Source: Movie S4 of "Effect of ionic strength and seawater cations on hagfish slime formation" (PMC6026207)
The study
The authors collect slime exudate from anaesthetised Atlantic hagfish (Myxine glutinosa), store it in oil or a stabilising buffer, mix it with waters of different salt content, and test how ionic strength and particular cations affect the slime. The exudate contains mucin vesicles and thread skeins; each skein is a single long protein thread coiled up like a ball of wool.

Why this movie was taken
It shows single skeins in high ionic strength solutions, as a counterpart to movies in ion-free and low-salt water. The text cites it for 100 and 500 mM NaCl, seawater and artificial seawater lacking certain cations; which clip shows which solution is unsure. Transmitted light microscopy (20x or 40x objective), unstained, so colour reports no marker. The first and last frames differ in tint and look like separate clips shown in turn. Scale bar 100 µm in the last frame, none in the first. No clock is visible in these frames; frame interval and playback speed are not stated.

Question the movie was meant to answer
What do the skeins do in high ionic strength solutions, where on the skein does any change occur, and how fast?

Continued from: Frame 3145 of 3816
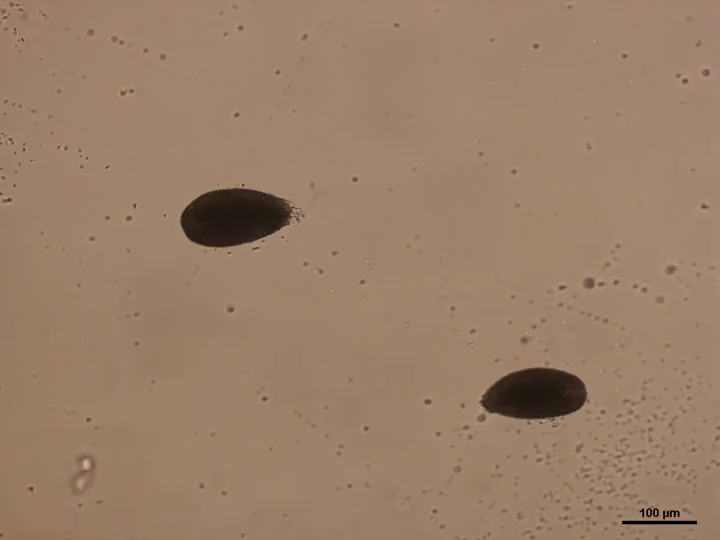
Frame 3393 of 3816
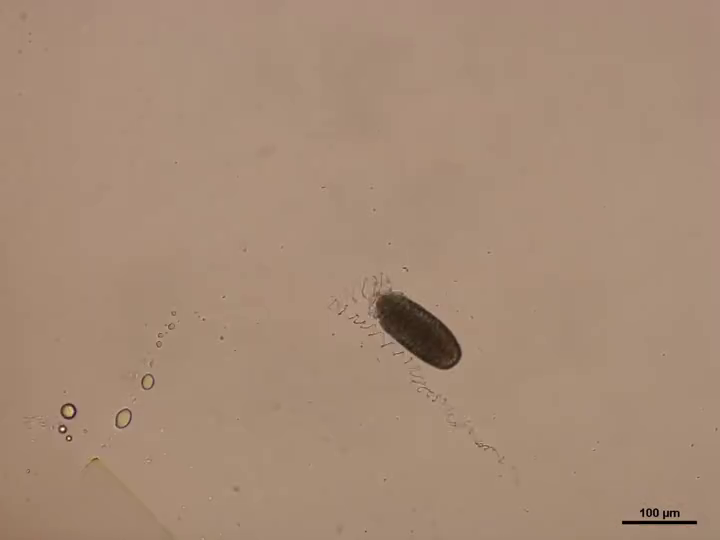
The skein that had the small fringe now unravels extensively in what is presumably seawater without Ca²⁺ and Mg²⁺, so end-first release needs neither ion added. By frame 3186 the fringe has grown only slightly, but then it opens in a rapid step: between 3193 and 3228, in sped-up footage, a tangle spreads to about 120 µm off the tip. It then spreads more slowly to about 220 µm. Drops nearby hold their places, so stored strain probably drives this. The outermost thread is thinner and more finely zigzagged than the coarse bends near the body. From other work, the thread tapers toward its ends (PMC4931674), so the thin end may have emerged first, though focus could contribute.

The second skein starts later and releases far less: a thread emerges from its narrow tip by about frame 3242 and forms a wavy strand about 50 µm long by 3284, with little added afterwards. Its neighbouring granules persist, so if they are mucin vesicles, most have not ruptured.

By frame 3393 the movie shows another skein. No new title card intervenes and the last one announced several movies, so it is presumably in the same solution. It too is open at one end, its slack zigzag thread running past the packed body.

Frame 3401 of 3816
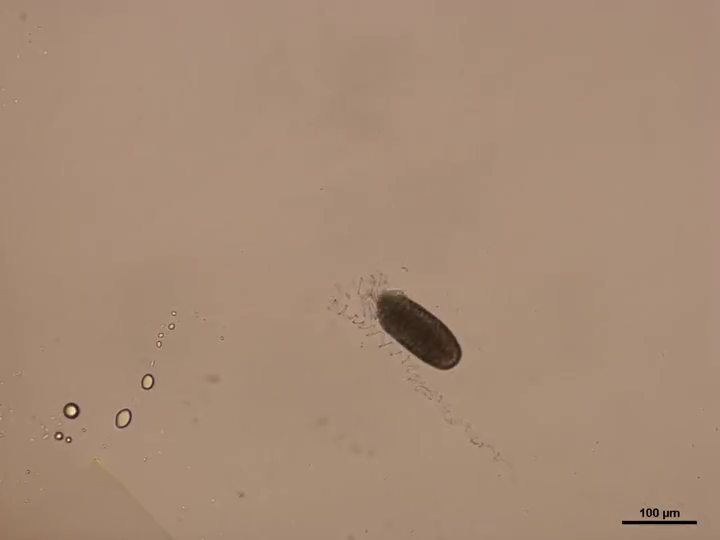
The skein does not visibly release more thread over this short interval. Its packed body, the zigzag fringe at the opened end and the slack thread running past its flank all keep their shape and place. The bends persist without spreading, so the freed thread probably lies close to its relaxed, curved shape under little tension, while glue still holds the deeper loops. Eight frames are too few to tell a stall from slow peeling. Granules fade and drops sharpen because the focus shifts, so mucin vesicle rupture cannot be inferred.

The drops, probably oil, do qualify an earlier argument. The oval ones stay oval and fixed, although a free oil drop should round up under surface tension, so they may be stuck to the glass. Two round drops nearby shift by roughly 4 and 10 µm. Stationary drops are therefore weaker evidence against flow than I implied, at least in this clip.

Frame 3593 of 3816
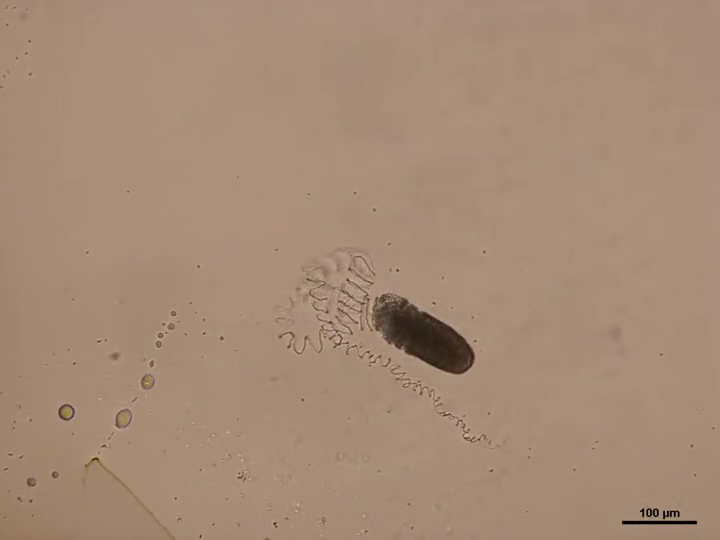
The skein is still peeling, so the preceding quiet interval was a pause or very slow release rather than a lasting stall. A small bulge lifts at the opened shoulder by frame 3433 and swells into a translucent cap by 3497. By 3529 the cap has opened into a row of loops, which fans out through 3561 and by 3593 is separated from most of the body's end by a narrow clear gap. The glue probably softened across a whole layer, whose loops then sprang apart together. Their near-parallel legs, about 35 µm long, suggest that they keep the order and curvature of packing. A focus change sharpens this view but does not create the spreading.

The older thread alongside has much finer bends and hardly moves. The opened end is now rough and notched down one flank, and the body has lengthened by about 10 µm, probably through loosening. Its far end lies about 20 µm farther from the fan, partly because of this lengthening and partly because the body's centre has moved about 12 µm, perhaps pushed by its loops, though small drops elsewhere also drift, so weak flow may contribute.

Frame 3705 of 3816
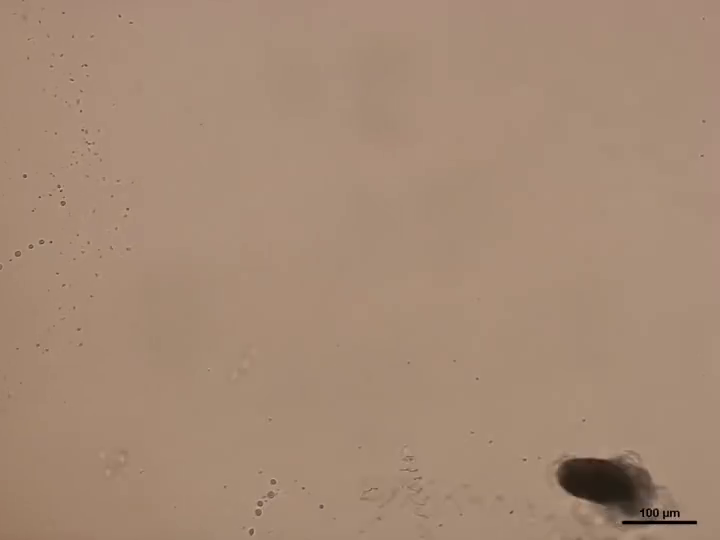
The skein now meets strong flow, which opens its thread further. By frame 3612 a large bubble or fluid front has arrived, and the skein has moved about 350 µm with its thread while the drop chain stays fixed. Those drops must be stuck to the glass, so in this clip stationary drops cannot argue against flow. Loose zigzags trail from the opened end, and nested arcs stand along one flank. They may have peeled there under drag, widening the end-first pattern, or been folded back from the end. Through frame 3686 the bubble's edge backs away and loops at the end fan out slightly, but the body does not visibly shorten, so glue probably still holds most of the thread.

By frame 3705 the bubble has gone and what is probably the same skein has been swept roughly 400 µm farther. Its loose material lies on the opposite side, so it probably turned over. Blur and tilt prevent judging new release; faint wavy thread far from the body may have been stretched out or left behind.

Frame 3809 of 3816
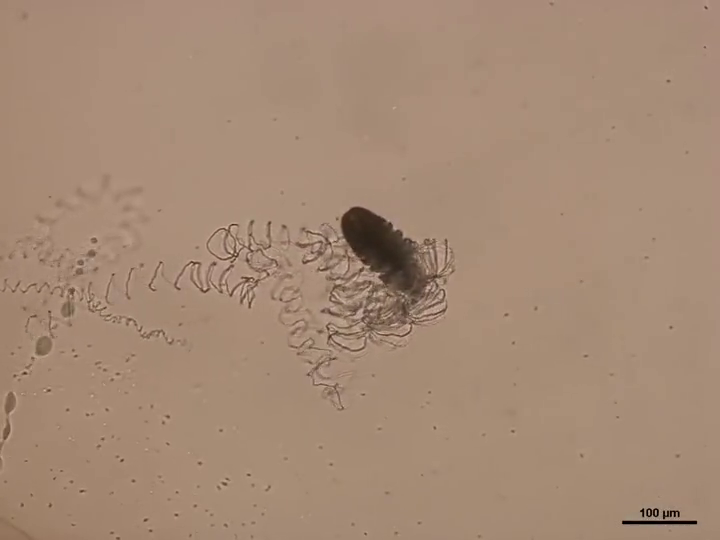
The skein keeps opening after the flow has subsided, so its stored strain again seems sufficient to spread loosened loops. The dense frayed mass at the opened end separates into a fan of near-parallel loops that widens by roughly 15 to 20 µm, mainly between frames 3774 and 3792, while the skein and stuck drops keep their spacing. Sharper focus exaggerates the change. Deep scallops now mark the lower flanks, probably bundles parting as glue weakens away from the end, whereas the opposite end stays smooth and packed.

The thread can be followed about 500 µm from the body, changing from broad loops to fine zigzags, which fits its known taper. Even the earlier flow, which carried the whole skein about 400 µm past the stuck drops, did not pull the thread straight, so drag on it was probably brief or weak.

Skein and drops shift together after frame 3705, mostly by stage movement. The skein itself pivots until about frame 3740.

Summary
A hagfish thread skein is one long protein thread packed in ordered loops. From other work, a protein glue holds the loops against their stored elastic strain. In every clip where thread release can be followed, the skein peels from one end. The first three skeins follow a card naming 100 mM NaCl. The first is closed at frame 113, probably still under oil, shows a first loop by 274 and has a tangle by 641. The second sheds loops from its narrow tip by 820. The third meets the solution at about 1324, has free loops by 1387 and nearly stops by 1841. In presumed 500 mM NaCl, loops fan out by 1998 and release then slows. Without K⁺ and Na⁺, a crown of loops forms by 2921 and breaks into packets by 3009. Without Ca²⁺ and Mg²⁺, one skein opens into a tangle between 3193 and 3228 while its neighbour releases only a short strand. The last skein, presumably in the same solution, pauses, fans out (3433–3593), is moved by flow, and opens further by 3809. Freed thread stays bent and slack, so stored strain probably drives much of the release, with flow sometimes helping.

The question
The movie answers this largely. Skeins in high ionic strength solutions unravel gradually and incompletely, and none bursts open at once. In the companion movies, by contrast, skeins in ion-free water and 10 mM NaCl open through most of the body. Release here starts at one end, narrow wherever the shape is clear (frames 253–641, 806–1297, 1345–1529, 3145–3228). The flanks loosen only late, near the opened end (3593–3809), and the opposite end stays packed. Release needs neither added Na⁺ and K⁺ (2553–3077) nor added Ca²⁺ and Mg²⁺ (3145–3393), if the title cards name the clips that follow. Speed is only partly answered. In 100 mM NaCl the first loops appear about 130 frames after the solution arrives in the first skein and within about 60 frames in the third, in footage labelled 6x sped up. The Ca²⁺- and Mg²⁺-free clips carry the same label. The 500 mM NaCl and K⁺- and Na⁺-free clips carry none and are perhaps at normal speed, but their onsets were missed. Without a clock or frame rate, seconds cannot be given.

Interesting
1. The narrow end repeatedly opens first. Freshly harvested skeins of this species are reported to start at the apical end (PMC5550916), where the thread is coiled without clear order (PMC4931674). If the narrow end here is the apical one, its loops may be less tightly bound, or its glue thinner or more soluble. I am confident of the pattern but not the cause. Marking the nuclear (basal) end, then applying solution or protease at either end, and imaging both ends by electron microscopy, would test this.

2. Loops leave in packets that later separate (2553–2646, 2936–3009), and whole layers fan out together (3433–3593). Glue may be weaker between groups of loops than within them. The packets are clear; the glue explanation is a guess. Labelling glue and thread proteins during release, or pulling loops with a microneedle while measuring force, would test it.

3. Thread release goes on while nearby granules persist; in 500 mM NaCl the number of granules in the dense crowd stays essentially constant (1921–2457). If these are mucin vesicles, unravelling can start without their widespread rupture. This would fit the finding that old skeins washed free of mucin still unravel in trypsin without flow (PMC5550916). I am unsure, because they may be oil drops. Mucin and lipid stains would identify them, and washed fresh skeins in still salt solution would test independence from mucus.

